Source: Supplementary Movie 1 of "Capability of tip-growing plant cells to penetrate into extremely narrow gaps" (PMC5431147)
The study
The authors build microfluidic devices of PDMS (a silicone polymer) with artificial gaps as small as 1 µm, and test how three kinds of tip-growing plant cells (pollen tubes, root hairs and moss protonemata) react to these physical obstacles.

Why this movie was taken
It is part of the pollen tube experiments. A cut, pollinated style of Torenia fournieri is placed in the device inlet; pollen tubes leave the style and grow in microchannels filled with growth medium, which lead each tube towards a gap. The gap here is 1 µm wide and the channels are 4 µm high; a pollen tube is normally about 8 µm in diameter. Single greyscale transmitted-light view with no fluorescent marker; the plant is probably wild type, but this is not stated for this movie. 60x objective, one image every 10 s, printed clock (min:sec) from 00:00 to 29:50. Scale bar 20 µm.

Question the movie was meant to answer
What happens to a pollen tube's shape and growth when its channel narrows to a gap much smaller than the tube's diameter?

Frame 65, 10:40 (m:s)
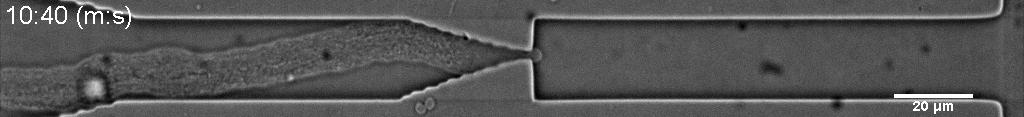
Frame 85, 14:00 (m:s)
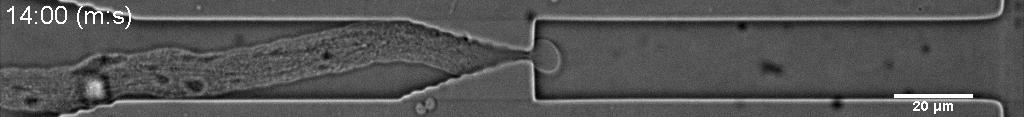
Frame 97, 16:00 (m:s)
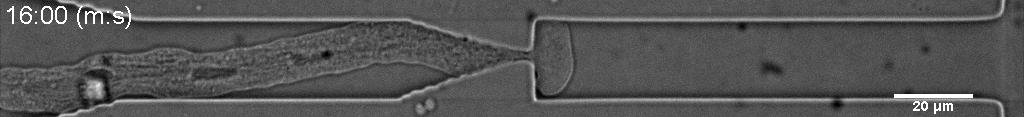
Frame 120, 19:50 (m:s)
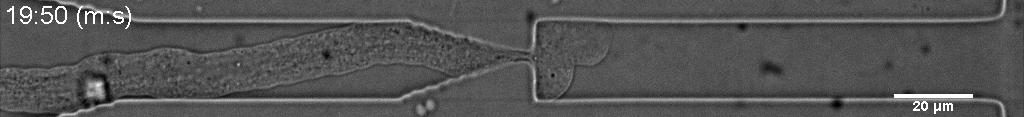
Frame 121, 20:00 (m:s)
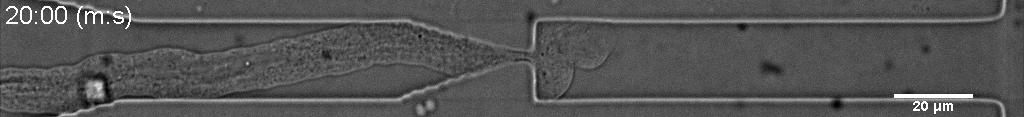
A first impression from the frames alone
The slit itself seems to be pushed open by the tube and stays wider. Frames: in the close-ups the clear distance between the two slit edges looks roughly constant up to about 08:30. It looks wider once the bud emerges (from about 09:20) and more so by 13:30-14:20, perhaps by a third to a half by eye. Most of the apparent shift is in one edge, and the wider opening is still there at 29:50. The notes treat the slit as fixed at 1 µm. Knowledge: PDMS is elastic, and turgid pollen tubes can exert dilating force on it. Inference: the tube may be wedging its passage open, so its neck would be wider than nominal and the stall could include a period of force build-up. The caveat is optical: filling the slit with cytoplasm changes refraction and edge halos, and focus also changes during the movie.

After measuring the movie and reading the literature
Silicone slit looks wider once tube fills it
When a pollen tube squeezes into a 1 µm silicone slit, the slit looks wider by roughly a quarter of a micrometre; the authors already reported this for this very tube, and this movie cannot show how much of it is real opening and how much is a change in the image of the edges.

A pollen tube under turgor pushing through soft silicone could pry its passage open. The first reader thought the slit widened by a third to a half when the tube entered. Something does change, but less than that; its cause cannot be settled here, and it is not new.

The test that would decide, deflating the tube or putting beads in the silicone, was not done. What can be seen is this. The distance between the inner margins of the bright edges at the lip rises from 7.2 to 8.1 pixels as the bud emerges and to 9.1 by the end (0.253 µm per pixel). The crests separate less and the outer flanks draw together, so part of the change is a thinning halo. One refocus at 20:10 alone changes the apparent separation by 1.1 to 2.2 pixels. After correcting for focus, a step of 0.5 to 1.3 pixels remains at all three slit positions when cytoplasm arrives. Both edges shift, not mainly one.

The movie holds a partial control. Beyond the slit the tube lies against one straight wall with free space on its other side. In 13 of 13 stretches of that wall, all along one tube, the edge jumps outward by 1.3 pixels on contact and settles at 0.6; the untouched wall changes by 0.1. Two touched edges would give about 1.2 pixels, the size of the slit step. The step also follows the filling front.

Several results speak against optics alone. The wall shift relaxes to about 0.3 pixel late, while the lip still shows 1.2. At matched focus the lip widens a further 0.7 pixel between the early and late frames. A second wall, before the slit, shows little shift on contact. Five of the authors' twelve tubes end at zero widening although their slits filled, and moss cells opened such gaps to about 2 µm. A real opening of a few tenths of a micrometre also fits published Camellia pressures and typical silicone stiffness (inference). I call it about even. There is no clear sign of force building up during the stall.

The source paper already reports both observation and interpretation: some gaps widened, credited to turgor. Supplementary Fig. S2 tube #2 is this movie, scored 0%, 50% and 50%. Earlier Camellia work, described in a review, used PDMS deformation to measure force.

What remains is a modest caution from one movie: small widenings read from transmitted light need a contact and focus control.

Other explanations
Real elastic wedging by turgor (45% as the larger part). For: authors' interpretation; moss cells open a 1 µm gap to about 2 µm after 3 weeks in the same kind of PDMS device; a review reports PDMS deformation by Camellia tubes and a dilating pressure of 0.15 MPa. Inference: with a modulus near 2 MPa and a 4 µm high contact this gives a few tenths of a µm, the size of the signal. The late further growth at the lip fits it. Against: comparable shift at a wall that is not wedged (13 of 13 stretches) and the locality of the step.

Focus drift alone (5%). For: a refocus alone changes the apparent separation by 1.1-2.2 px. Against: the step coincides with local filling and survives focus correction and focus matching.

Stage drift (under 1%): moves both edges together and cancels in the separation.

Force build-up during the stall: not supported. Mid and upstream residuals do not rise through frames 57-72; the lip rises about 0.2 px, within noise.

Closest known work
PMC5431147 (opened): the source paper, nearest of all; same tube, same widening, scored 50% and credited to turgor. What is left: sub-pixel tracking, and the straight-wall and refocus comparisons.
PMC8579190 (opened, passages): review stating that Camellia tubes pass constrictions by changing shape or deforming PDMS, and that PDMS deformation gave a dilating pressure of 0.15 MPa (citing Sanati Nezhad 2013). Same principle, larger tubes and gaps.
PMC5158026 (opened, passages): lab-on-chip pollen tube mechanics; cites Sanati Nezhad 2013 (PNAS 110:8093), which my search did not return and I did not open.
PMC8262946 (not opened, abstract only): hyphae in channels narrower than themselves; no gap widening in the abstract.

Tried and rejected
Phase-correlation tracking of PDMS marks: changing focus alters their appearance. Black dots as fixed references: the left dot does not move while the device drifts, so it probably lies in the optics (inference). Raw halo distance as slit width: inner and outer definitions disagree in sign. PDMS face against end wall as evidence of bending: nothing clear at bud emergence; later differences up to about 0.8 px are mixed with focus and contact. Lower-wall readings at x of 900 and above: contaminated by the scale bar, dropped in a check. Left-channel contact as a second control: small and not separable from slow drift. Movie 2 as a repeat: no PDMS edges.

